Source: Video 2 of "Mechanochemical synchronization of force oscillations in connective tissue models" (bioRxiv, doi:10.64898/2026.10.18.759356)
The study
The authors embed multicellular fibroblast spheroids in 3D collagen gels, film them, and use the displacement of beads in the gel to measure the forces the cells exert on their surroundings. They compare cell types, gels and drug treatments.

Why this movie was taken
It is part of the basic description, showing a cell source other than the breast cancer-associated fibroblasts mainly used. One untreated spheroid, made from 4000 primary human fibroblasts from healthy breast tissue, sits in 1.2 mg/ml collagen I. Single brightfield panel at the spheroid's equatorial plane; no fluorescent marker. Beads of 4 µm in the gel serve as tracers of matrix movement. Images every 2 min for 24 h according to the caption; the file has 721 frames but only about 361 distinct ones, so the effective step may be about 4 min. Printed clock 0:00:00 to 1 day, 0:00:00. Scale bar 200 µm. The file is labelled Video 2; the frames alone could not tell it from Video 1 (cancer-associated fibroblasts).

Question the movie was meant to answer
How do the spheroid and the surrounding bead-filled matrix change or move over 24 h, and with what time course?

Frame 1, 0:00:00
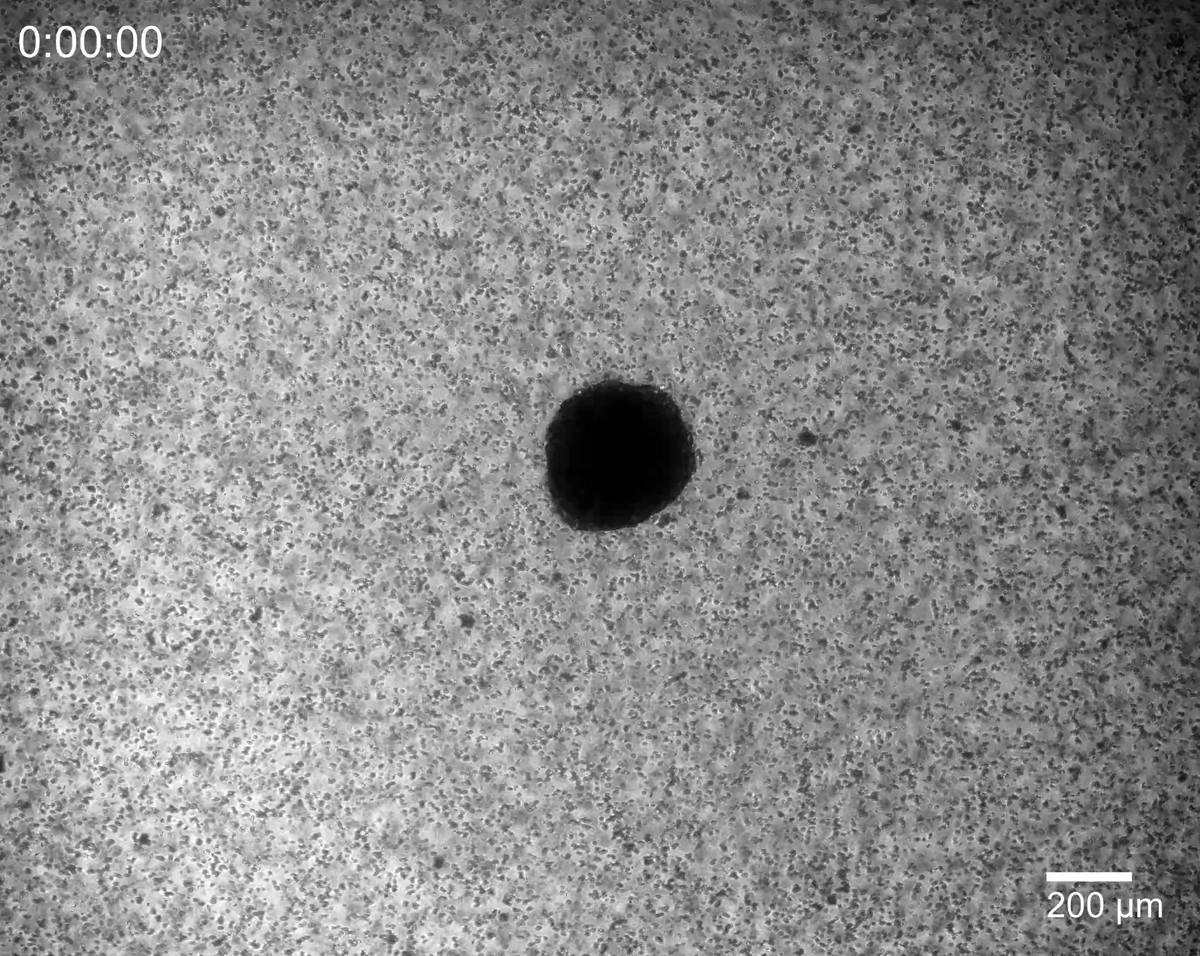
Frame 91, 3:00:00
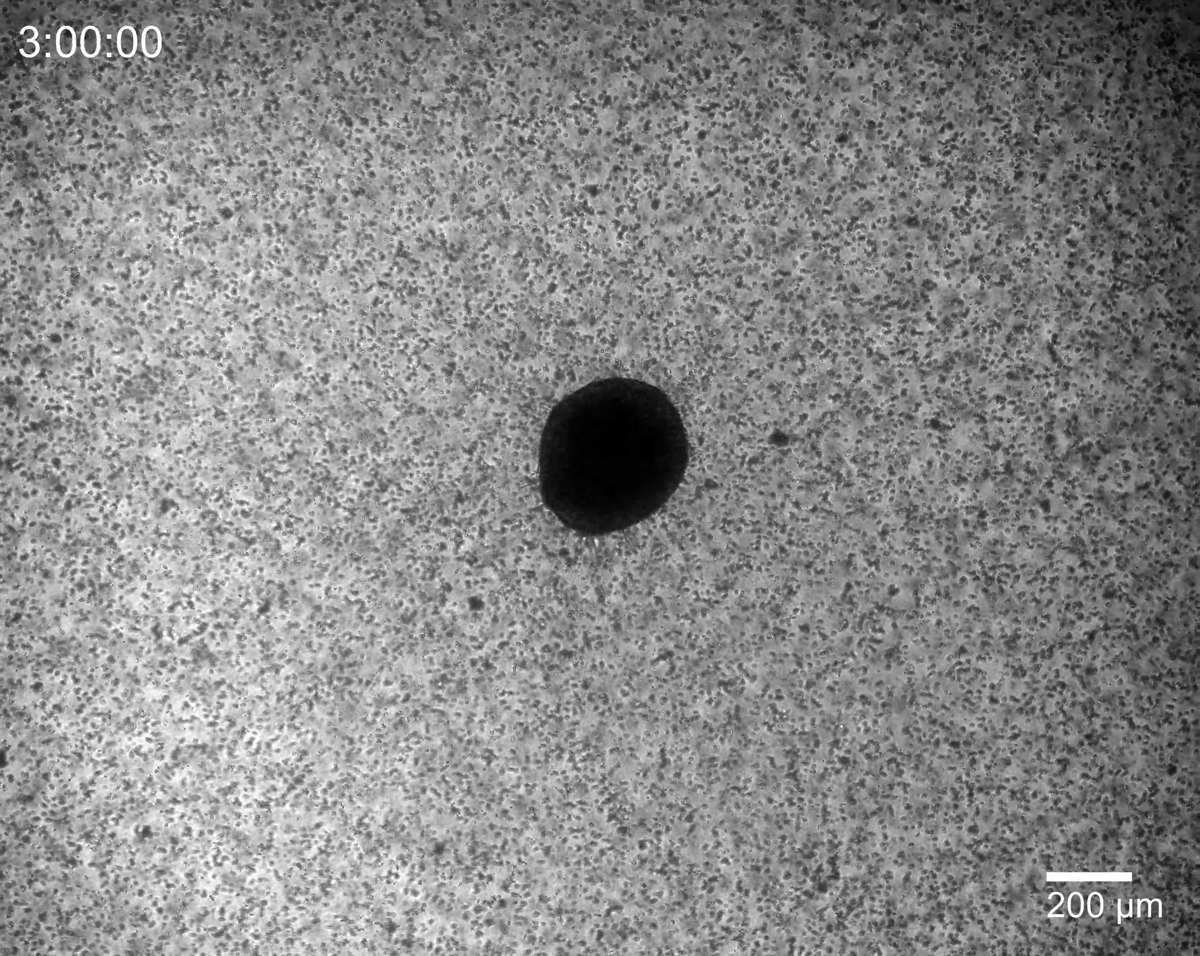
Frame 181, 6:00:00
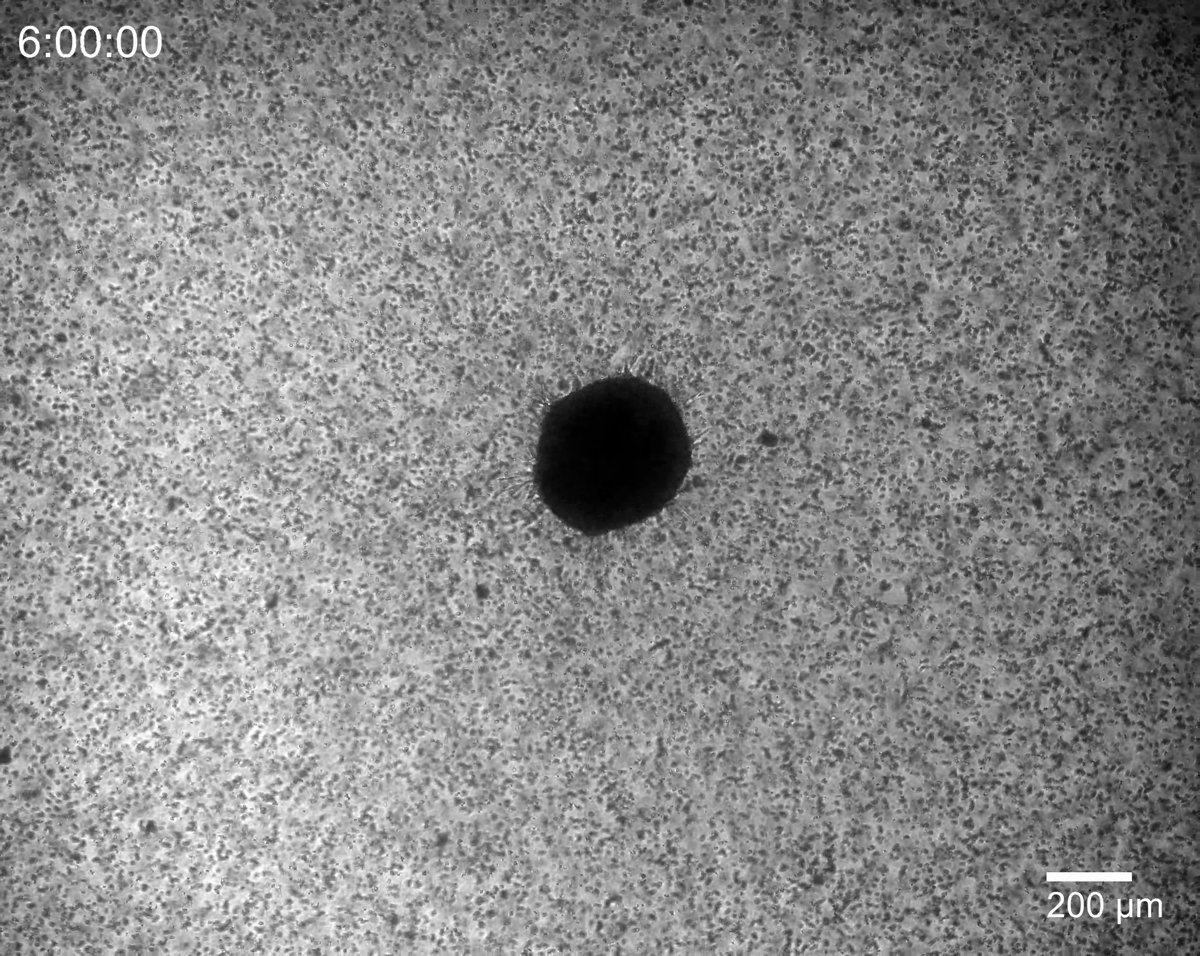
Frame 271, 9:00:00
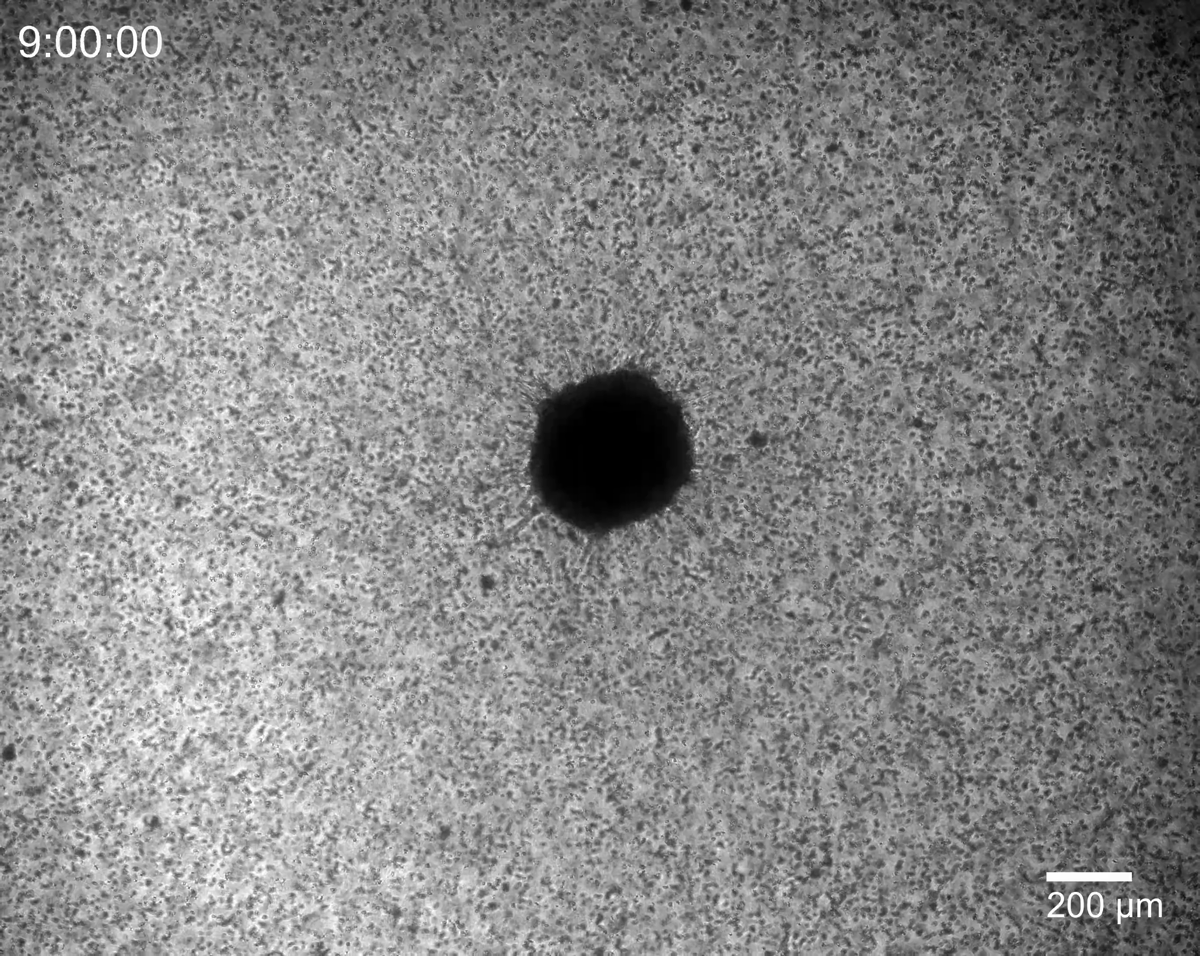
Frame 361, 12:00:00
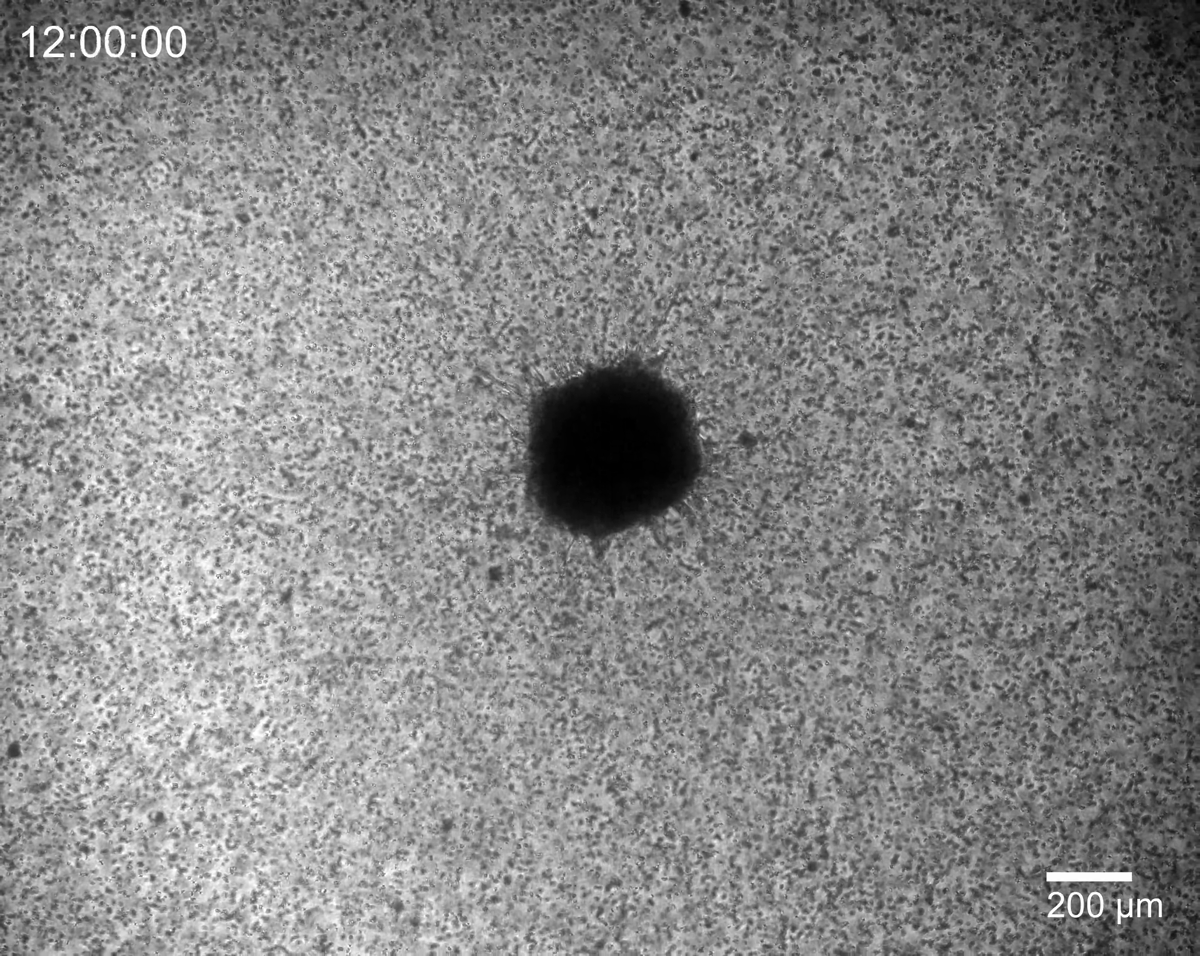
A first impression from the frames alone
Healthy fibroblasts pull steadily and pulse rarely where the companion cancer-associated spheroid pulses regularly. Seen: this movie shows eight recorded releases in 24 h, seven of them under 1 µm and irregular in time. According to the summary, the companion movie shows recoils of several micrometres about every 24 minutes from the first hour. Inference: coordinated pulsing may depend on cell state (activation, coupling, contractility) and not be a general property of fibroblast spheroids. One spheroid of each kind cannot separate cell type from donor, batch or handling, and the labels of the two videos cannot be verified from the frames.

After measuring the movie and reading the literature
One healthy fibroblast cluster pulsed rarely and weakly
In one movie, a ball of healthy breast fibroblasts pulling on collagen let go only five to eight times in a day, mostly slightly, while one ball of cancer-associated fibroblasts let go 52 times and harder; some batches of cancer-associated cells in the same paper are just as quiet, so the cause is untested.

What cannot be tested comes first: there is one healthy-fibroblast movie, and the Methods give no passage, donor or medium for those cells. No cause for the difference can be established here.

Fibroblast spheroids pull collagen inward, and in cancer-associated fibroblasts (CAFs) the pull is interrupted by brief synchronous releases. I measured both movies with one tracker at the same 4-minute step.

The observation holds for one spheroid of each kind. The healthy one shows five clear releases (6.6, 7.4, 9.5, 15.6, 17.4 h), or eight at a 0.5 µm cut-off. Only the one at 9.5 h is large, about 3 µm. The CAF one gives 52 at a median of 24 minutes, around 3 µm each. Injected shifts of 0.1 µm and more are recovered, so pulses of CAF size were not missed. The five clear releases are outward in every direction and do not grow with distance, unlike a magnification change. Quiet periods show no local or rotating activity above noise. 'Steady' is wrong in one respect: the pull slows about eightfold over the day.

Whether this reflects cell state cannot be told. Some CAF batches in Extended Data Fig. 4 are quieter than this spheroid, with mean intervals of about 560-1300 minutes, and interval tends to shorten with passage and time in culture. Non-cancer hepatic stellate cells gave 11 strong pulses in 20 hours with similar gel displacement, which speaks against force alone. Evidence also runs against my preferred culture-history or batch reading: only 4-5 of about 27 CAF batches are that quiet, two of them after about two weeks in culture, and the paper finds no effect of passage on force, though this spheroid pulled less. I give batch or culture history about 50% and cell state about 30%.

The paper cites this movie when asking whether oscillation is general and titles it 'Force oscillations'. I found no interval, amplitude or sample number for these cells, and Fig. 1 plots only CAFs and stellate cells. The movie supports 'one healthy spheroid can pulse', but not the roughly 30-minute rhythm, in these cells.

The phenomenon is known: the same group reported synchronous twitching in luminal B spheroids and smooth contraction in others in 2020 (PMC7192581). What remains new is the count in this single movie. The deciding test is passage-matched spheroids from several healthy and cancer donors in one medium, counted blind with the authors' 3 µN rule.

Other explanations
1. Cell state: healthy, less activated fibroblasts trigger pulses less (first reader). For: lower gel displacement, a spheroid that disperses unlike Video 1, and most CAF batches being fast. Against: 4-5 quiet CAF batches and strongly pulsing HSCs, though cultured HSCs are usually activated (established knowledge, so weak evidence). Untested. About 30%.
2. Lower force alone. For: the paper links interval and amplitude to contractility (Extended Data Fig. 4b). Against: HSCs moved the gel 164 µm in 20 h, close to 136 µm here, yet gave 2.6-7.5 µm pulses; one 3 µm pulse occurred here; the CAF panel of Video 14 totalled only 106 µm, in a different ring, with 5-7 µm pulses. About 10%.
3. Coherent pulses replaced by a travelling wave, as in paused CAF spheroids. Against: no angular signal above noise; very weak waves cannot be excluded. Under 5%.
4. Measurement or file artefact. Against: the controls in a check. For: falling sharpness in both movies. Under 5%.
5. Swapped videos. Pixels cannot exclude it. Under 5%.

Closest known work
Nearest: PMC13738475, the source preprint (read through its PDF). Same: rare pulsing in some CAF batches, weak pulsing in NIH3T3. Left as new: only the count and size of releases in its one healthy-fibroblast movie. PMC7192581 (Mark 2020, eLife; opened by keyword): luminal B spheroids twitch in synchrony from about 2 h, 2-20 µN, while triple-negative primary cells, U87, A172 and tumoroids rise monotonically; same assay, no healthy fibroblasts in the passages returned. PMC7266637 (its correction; opened by keyword): the passage returned concerns embedding methods. PMC3653915 (Godbout 2013; opened by keyword): rat myofibroblast calcium oscillations, period 65-84 s, faster on stiffer substrates; single cells and another timescale. Six searches listed no paper comparing pulse rates of healthy and cancer-associated breast fibroblast spheroids.

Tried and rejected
Hidden local or rotating pulses: sector-only events cluster at 8.8, 17.7 and 18.0 h and quiet-period modes look like noise. Magnification change: rejected by falling or flat radial profiles. Threshold dependence: 1-12 events in the main movie against 50-52 in Video 1. Force as sole cause: HSC comparison speaks against it. The 16000-cell panel was not usable. Not run: force reconstruction in µN, so the authors' 3 µN cut-off could not be applied; any donor or passage comparison.

